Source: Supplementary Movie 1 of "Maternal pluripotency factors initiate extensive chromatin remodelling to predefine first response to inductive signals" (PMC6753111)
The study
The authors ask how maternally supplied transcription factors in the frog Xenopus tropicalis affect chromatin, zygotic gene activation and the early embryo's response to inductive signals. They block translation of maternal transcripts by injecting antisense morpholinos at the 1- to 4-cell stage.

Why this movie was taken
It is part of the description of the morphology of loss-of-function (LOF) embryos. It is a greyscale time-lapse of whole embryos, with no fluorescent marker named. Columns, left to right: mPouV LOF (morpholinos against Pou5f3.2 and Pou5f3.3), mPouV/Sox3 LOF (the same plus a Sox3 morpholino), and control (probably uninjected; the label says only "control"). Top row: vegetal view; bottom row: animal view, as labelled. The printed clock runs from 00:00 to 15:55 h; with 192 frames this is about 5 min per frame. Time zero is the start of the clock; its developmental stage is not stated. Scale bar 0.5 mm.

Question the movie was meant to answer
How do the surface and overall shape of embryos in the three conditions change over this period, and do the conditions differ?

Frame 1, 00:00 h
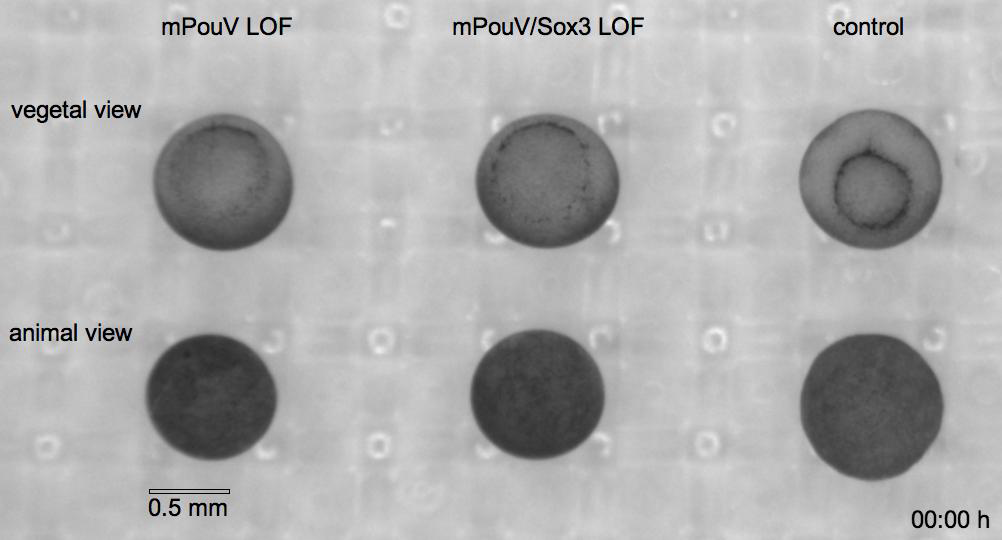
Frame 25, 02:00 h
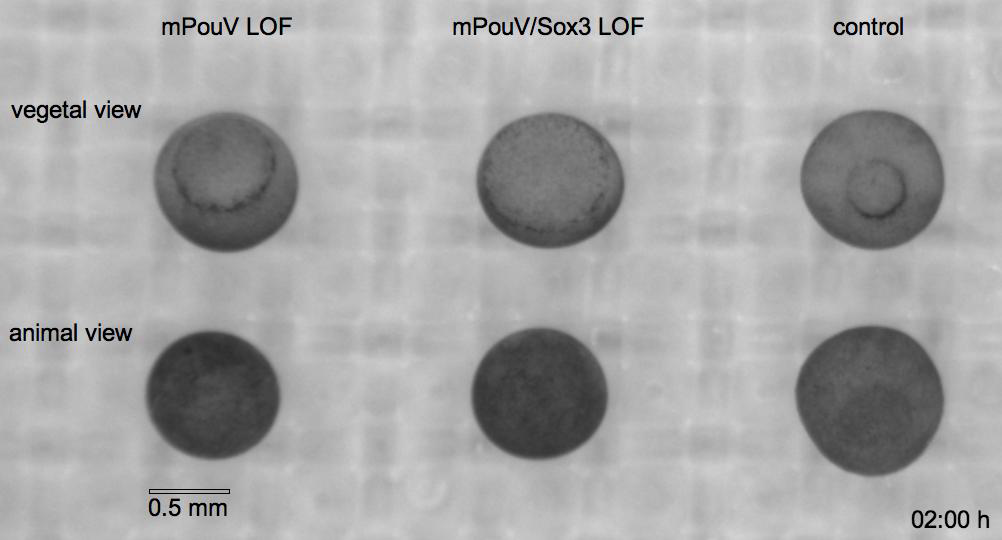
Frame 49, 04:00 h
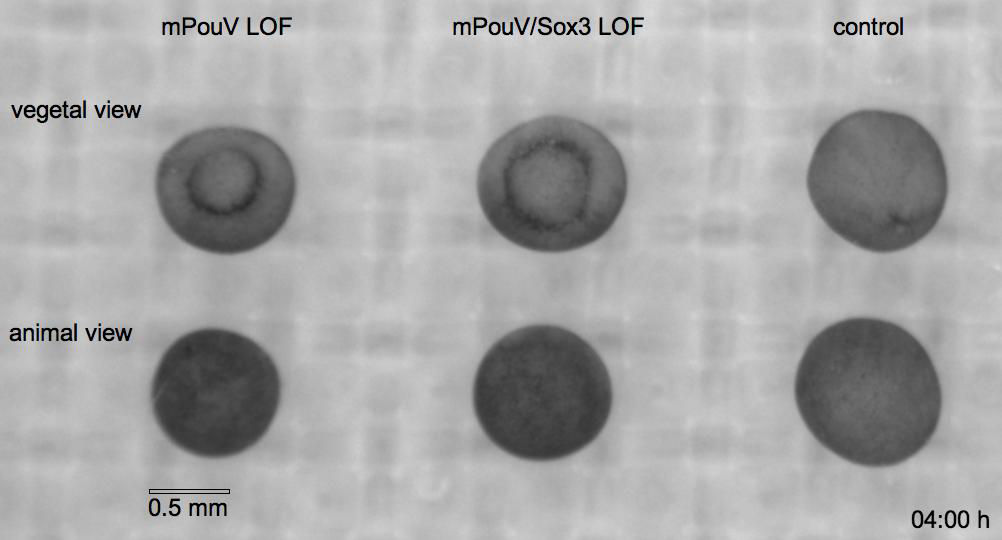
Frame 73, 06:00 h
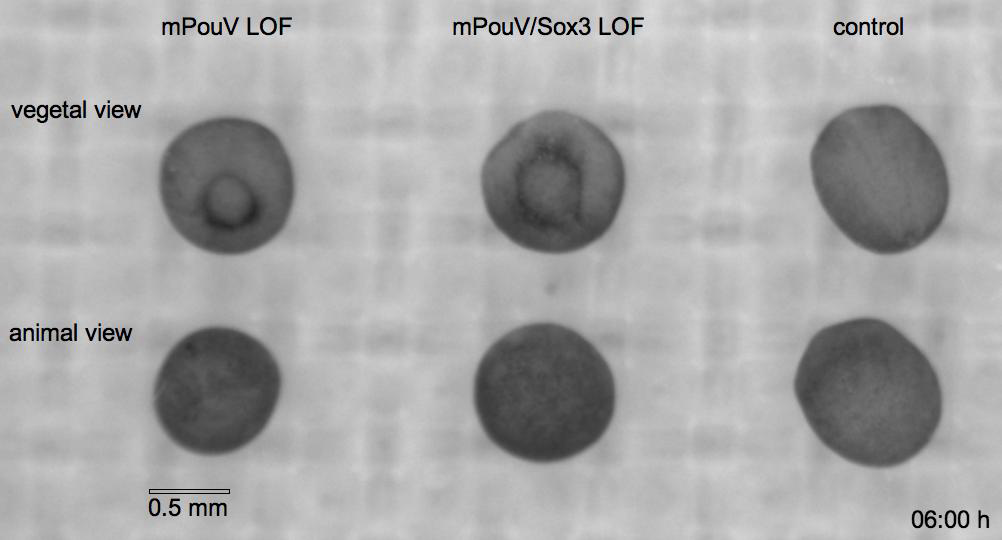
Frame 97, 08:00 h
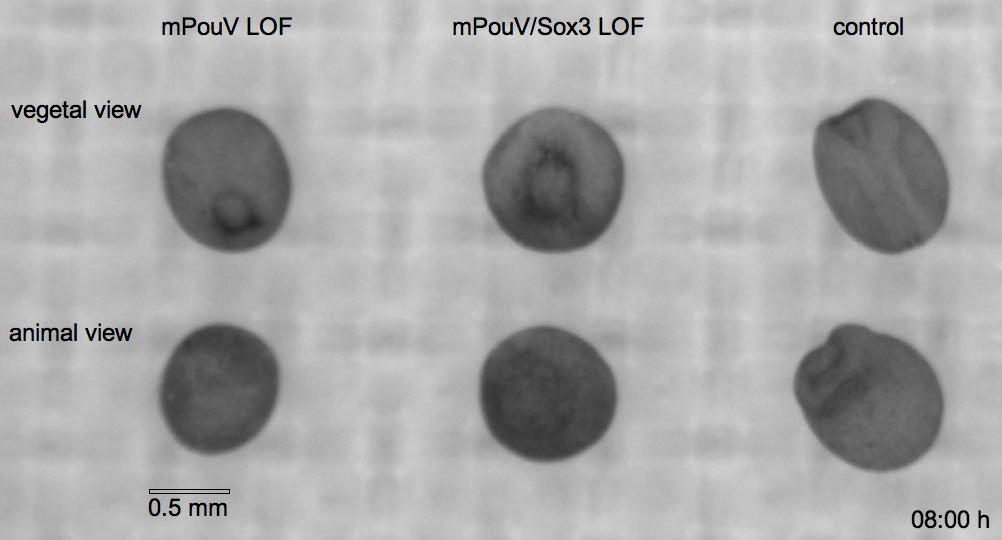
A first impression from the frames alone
Both LOF margins pull in at the same clock time, near 03:00, although they differ in severity. Seen: at frame 33 the mPouV LOF ring is still wide and the double LOF boundary lies near the outline. By frame 39 both have an inset ring, and the mPouV LOF outline also looks flatter. In this same window the control plug becomes very small and its animal-view dark patch disappears. The notes explain the step as each margin slipping past the equator, but the severities differ, so independent slipping should not coincide. Inference: either a shared disturbance (handling, temperature, membrane release) freed margins already under tension, or a developmental timer raises contractility at a fixed age even when PouV and Sox3 are depleted. The timer reading would be the more novel one.

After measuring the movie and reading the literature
Knockdown frog gastrulas shrink abruptly as ring jumps
In one movie, three of four frog embryos lacking maternal PouV or PouV plus Sox3 (and neither of two controls) suddenly lost 4-9% of their outline area during gastrulation, and in the two of them filmed from below the ring around the yolk jumped inward at that same moment; whether lost fluid, released tension or something else caused it is untested.

First, what cannot be tested: there is one movie, one embryo per condition and view, 5-min frames, no fluid marker and no side view. Cause and order of events therefore stay open.

The observation is real, in 2 of 2 vegetal-view LOF embryos. The mPouV ring jumps inward between frames 36 and 37 and the mPouV/Sox3 boundary between 37 and 38, against smooth closure in the one vegetal control. The first mPouV step is 7-20% of ring width depending on method; the double-LOF boundary goes from the outline (at most 138 px) to 94-98 px. Patches move inward on all sides in the double LOF, but mainly from top and sides in mPouV, where a small tilt may contribute. Background position and focus do not jump.

Each jump coincides with outline loss: about 7.6% over three frames and 4% in one. The animal-view mPouV embryo, margin out of view, loses 9% over frames 38-41 and partly rebounds with a crease at its edge. That is 3 of 4 LOF embryos and 0 of 2 controls; the animal-view double LOF does not step.

The drops end a steady outline growth and are followed by regrowth. I favour, at 40%, sudden venting of cavity fluid that lets a tense margin slip inward. The nearest precedent is archenteron fluid release in later, wild-type Xenopus (PMC10182286); both controls here show abrupt losses late in the movie, but those are also shape changes. Several measurements count against the idea. The double-LOF ring keeps narrowing, 94 to 67 px, while the outline regrows, so pressure could trigger but not set ring size. Swelling occurs in all six embryos. One LOF embryo swells to +13% without an abrupt drop. The mPouV embryo first loses height only. Elastic snap-through of the margin, backed by known marginal tension, is close behind at 30%.

The reader's two readings are not supported. A field-wide disturbance left no trace and skipped three of six embryos, although a mild one cannot be excluded. A contractility timer rests on two rings in one recording and does not itself predict outline loss. The close timing is unlikely under random onsets (about 0.05-2%), but that was computed after the fact.

The paper reports only failed closure in double LOF embryos, with stills; Fig. 7, Supplementary Fig. 8 and the supplementary text searched add nothing on this. What is left as new is a coincident outline loss and ring jump in open-blastopore LOF gastrulae. Injection injury could produce it, so it says little yet about PouV or Sox3.

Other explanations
1. Elastic snap-through of a tense margin passing the equator (the notes' slipping), outline loss being its consequence: 30%. For: marginal-zone tension is established and cut embryos contract rapidly (PMC5896886); the ring keeps tightening while the outline regrows; DV contracts from all sides. Against: PV ring already lay inside the outline; late control losses occur without an open ring. PA's margin is out of view, so PA is neutral.
2. Vitelline-membrane tear or collapse: 12%. For: crease and rebound on PA at 41-42 (1 of 3 stepping embryos). Against: no crease seen on PV or DV; a freed embryo would be expected to spread (inference). Membrane status not found in the passages read.
3. Field-wide disturbance: 10%. For: three onsets within three frames; under uniform random onsets span <=2 frames has chance 0.0005-0.005, span <=5 frames 0.002-0.023, but this was computed after seeing the data and leaves out the embryo that did not step. Against: no shift, focus or global light change; 3 of 6 embryos do not respond; staggered onsets. A mild disturbance leaving no optical trace cannot be excluded.
4. Contractility timer independent of PouV/Sox3: 5%. For: jumps one frame apart despite different severity. Against: n=2 rings, one recording, no age staggering; does not by itself predict outline loss.
5. Other, including embryo tilt as the main cause: 3%; checks argue against it. Frame splice, plate drift or focus artefact: not seen.

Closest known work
Nearest: PMC10182286 (opened, passages). Xenopus laevis embryos expel archenteron fluid through the blastopore after stage 20, with or without vitelline membrane; it also reviews swell-and-vent cycles in the mouse blastocoel. Same: abrupt fluid release from an embryo cavity. Differs: wild type, later, fluid directly labelled. Left as new here: an abrupt gastrula-stage outline loss coinciding with an inward jump of an open blastopore ring, in LOF embryos, with fluid unproven.
PMC5896886 (opened, passages): marginal-zone tension closes the blastopore; rapid contraction on cutting; closure sometimes stalls then recovers rapidly (personal observation). Closest to rival 1; no outline loss in passages read.
PMC11021196 (opened, passages): blastocoel volume and pressure in Xenopus gastrulae, with artificial inflation and deflation; no spontaneous venting or ring jump in passages read.
PMC2652113 (opened, passages): zebrafish betty boop margin constricts abruptly at 50% epiboly and the yolk bursts; different gene and outcome.
PMC9064293 (not opened, abstract only): convergent thickening as closure force.
PMC8831532 (not opened, abstract opening): zebrafish Pou5f3/Sox19b mutants, genomic.

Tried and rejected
Plate shift, focus or field-wide light change: none at the step. Rolling: not supported. Blobs explain earlier PV and PA spikes, not frames 36-41. Thresholding: steps persist at four thresholds in PV, DV and PA and are absent in DA and CV. The same detector finds the late control drops, so absence of steps in DA, CV and CA in frames 36-42 is informative. Simple pressure control of ring size: rejected, the ring keeps narrowing while the outline regrows. LOF-specific swelling: rejected, controls grow too. Unreliable and not used: ring fits for PV after frame 46 and CV at 42-44; DV centre patch match (r 0.53). PV ring fit width disagrees with the row band (118 -> 94 versus 115 -> 107), so a range is given.

